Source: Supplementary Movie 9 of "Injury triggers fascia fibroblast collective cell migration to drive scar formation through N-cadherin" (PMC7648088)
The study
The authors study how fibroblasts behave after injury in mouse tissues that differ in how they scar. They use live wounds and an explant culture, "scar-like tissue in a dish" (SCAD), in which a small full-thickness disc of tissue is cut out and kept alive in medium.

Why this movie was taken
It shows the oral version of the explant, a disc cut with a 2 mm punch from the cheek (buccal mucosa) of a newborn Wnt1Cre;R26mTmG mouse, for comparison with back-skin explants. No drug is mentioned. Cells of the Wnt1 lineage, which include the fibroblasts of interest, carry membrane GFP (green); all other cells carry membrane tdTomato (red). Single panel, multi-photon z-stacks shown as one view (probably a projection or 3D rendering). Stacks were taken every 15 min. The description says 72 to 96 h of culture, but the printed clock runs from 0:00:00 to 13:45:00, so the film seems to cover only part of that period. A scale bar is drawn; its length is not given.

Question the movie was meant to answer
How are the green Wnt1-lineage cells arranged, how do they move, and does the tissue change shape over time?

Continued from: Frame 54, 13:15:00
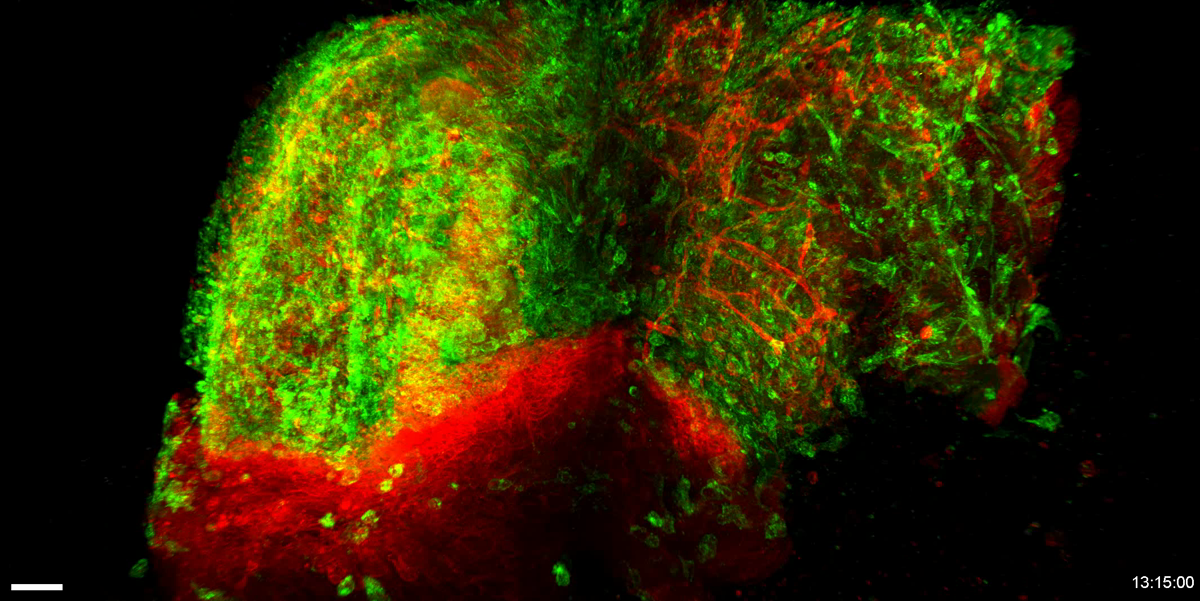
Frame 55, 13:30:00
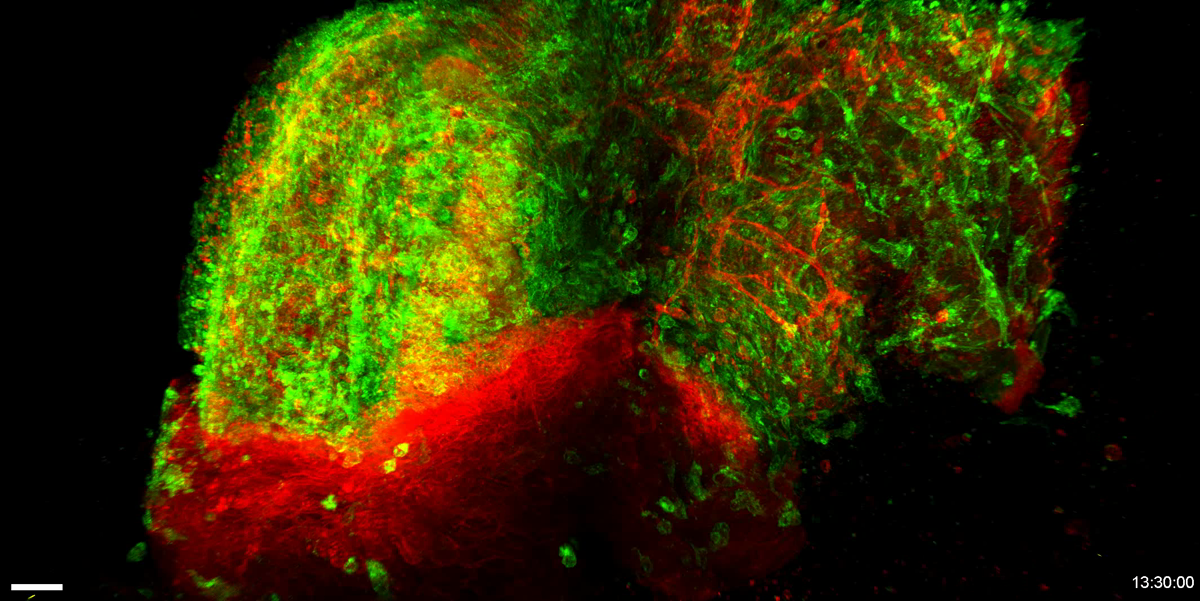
The explant jumps a third time in the same direction, and the field now also spreads slightly. The GFP-rich lobe, epithelium and vessel-like cords shift together, while the cord-bearing lobe and the cell beside the flap also move away from the GFP-rich lobe. The outer rim and the sheet's outlying cells scarcely join this sideways movement, so the disc widens by about 2%. Fibroblast contraction would pull these landmarks closer. Loose cells outside the tissue move outward as far as the cord-bearing lobe or further, so the spread is not simply the disc unfolding about its cleft; a change in the height or tilt of the whole sample is more likely.

Several GFP cells lying far out on the epithelium drop out of view, probably as the imaged depth moves, while the GFP pair nearer the border keeps its gap. Rounded GFP cells in the cleft stand out more clearly, as a change in depth would also produce, and they keep much the same order as their neighbours. I would not call this migration. The cell beside the flap looks more irregular but travels with the explant rather than crawling off.

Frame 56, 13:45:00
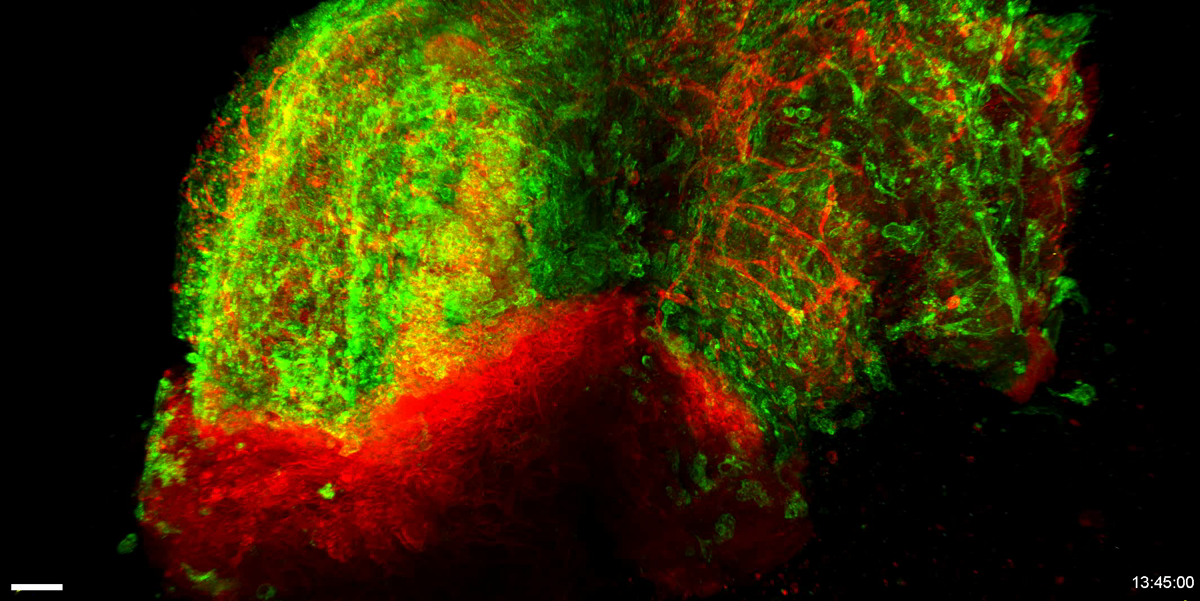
The explant jumps a fourth time in the same direction, spreads by another 2–3%, and changes depth. The epithelium, dense GFP column and vessel-like cords move together, while the outer rim and the cord-bearing lobe move apart, so the tissue is still not shortening. Loose cells outside again travel with it, as expected if the whole sample rises or tilts. Slender tdTomato strands, probably small vessels, come into view along the rim, while the GFP pair on the epithelium vanishes, following the cells further out that were lost at 13:30. Vessels and cells are unlikely to form or die in such an order within minutes; more probably the sample tilted, moving its surface out of the imaged volume, from the far edge of the sheet inward, and bringing deeper stroma into it. Some loosely attached cells could instead have washed off, and the pair can no longer be followed.

The cell beside the flap again travels with the tissue. Over this film, GFP cells mostly reshape among anchored neighbours after modest early compaction; the late displacements are shared by loose cells and so look mechanical, without clear collective fibroblast migration or sustained contraction.

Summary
This cheek explant keeps living stroma, probable epithelium and vessel-like cords together, and its Wnt1-lineage cells remodel locally within a largely stable framework. From 0:00 the GFP-rich lobe compacts at a steadily falling speed, by about 6% in width by 6:30, against little more than 1% in the other lobe, and neighbouring cells keep their order. This fits fibroblasts pulling on shared matrix, although settling or curling could look similar, and loose cells outside share part of the movement. From about 6:30 to 12:45 the width hardly changes, while stroma beside the epithelium slips slowly away from the border.

Meanwhile a polygonal tdTomato layer, probably epithelium, extends over stroma between the dense column and the cleft. GFP cells in the cord-bearing lobe lengthen into strands that are distinct by 10:00 and persist. The GFP pair on the epithelium separates at 12:15–12:30. From 13:00 to 13:45 the whole field, loose cells included, jumps stepwise and spreads slightly, probably through movement or tilting of the sample.

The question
The movie answers this partly. GFP cells form a dense rim and bands in one lobe, and a looser network of rounded and elongated cells around the cords in the other (0:00, 10:00, 13:00). They mostly change shape and shift locally among neighbours, with no evident collective stream; cells beside the flap and on the epithelium travel little on their own. The tissue does change shape, but modestly: across both lobes it narrows by 4–6% by 6:30, then plateaus. The late displacement (13:00–13:45) undoes that narrowing and is not cellular. In the study's back-skin explant filmed over a similar time, the GFP-rich region shortens roughly 10–15%, and it too slows. That agrees with weaker compaction in cheek, but with one explant of each, viewed differently, it cannot establish a difference. Cell identity, depth and force remain unresolved.

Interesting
First, a tdTomato layer with honeycomb membranes spreads over GFP-rich stroma between 1:15 and 11:45, and the vessel-like lattice in its path disappears. Epithelium may be resurfacing the cut tissue and covering the vessels, or endothelium may regress without flow as tissue rises into view. I am fairly confident of the change, less of its cause. Keratin 14, CD31 and cleaved-caspase-3 staining of timed explants, with depth-resolved imaging, would separate these.

Second, GFP cells near the outer margin of the cord-bearing lobe elongate into strands between 6:30 and 10:00 that last to the end. They may be fibroblasts aligning along matrix, or Schwann cells or pericytes. I am confident of the elongation, though depth may contribute. PDGFRα, SOX10 and NG2 staining, with second-harmonic collagen imaging, would test identity and alignment.

Third, compact GFP cells appear on the probable epithelium between 0:15 and 4:15, and one pair separates late. They could be escaped stromal cells or melanocyte-lineage cells, which Wnt1-Cre also labels in newborn facial skin [PMC10225710]; confidence is low. Keratin, vimentin and melanocyte markers in optical sections would show what and where they are, and a nuclear reporter would reveal divisions.

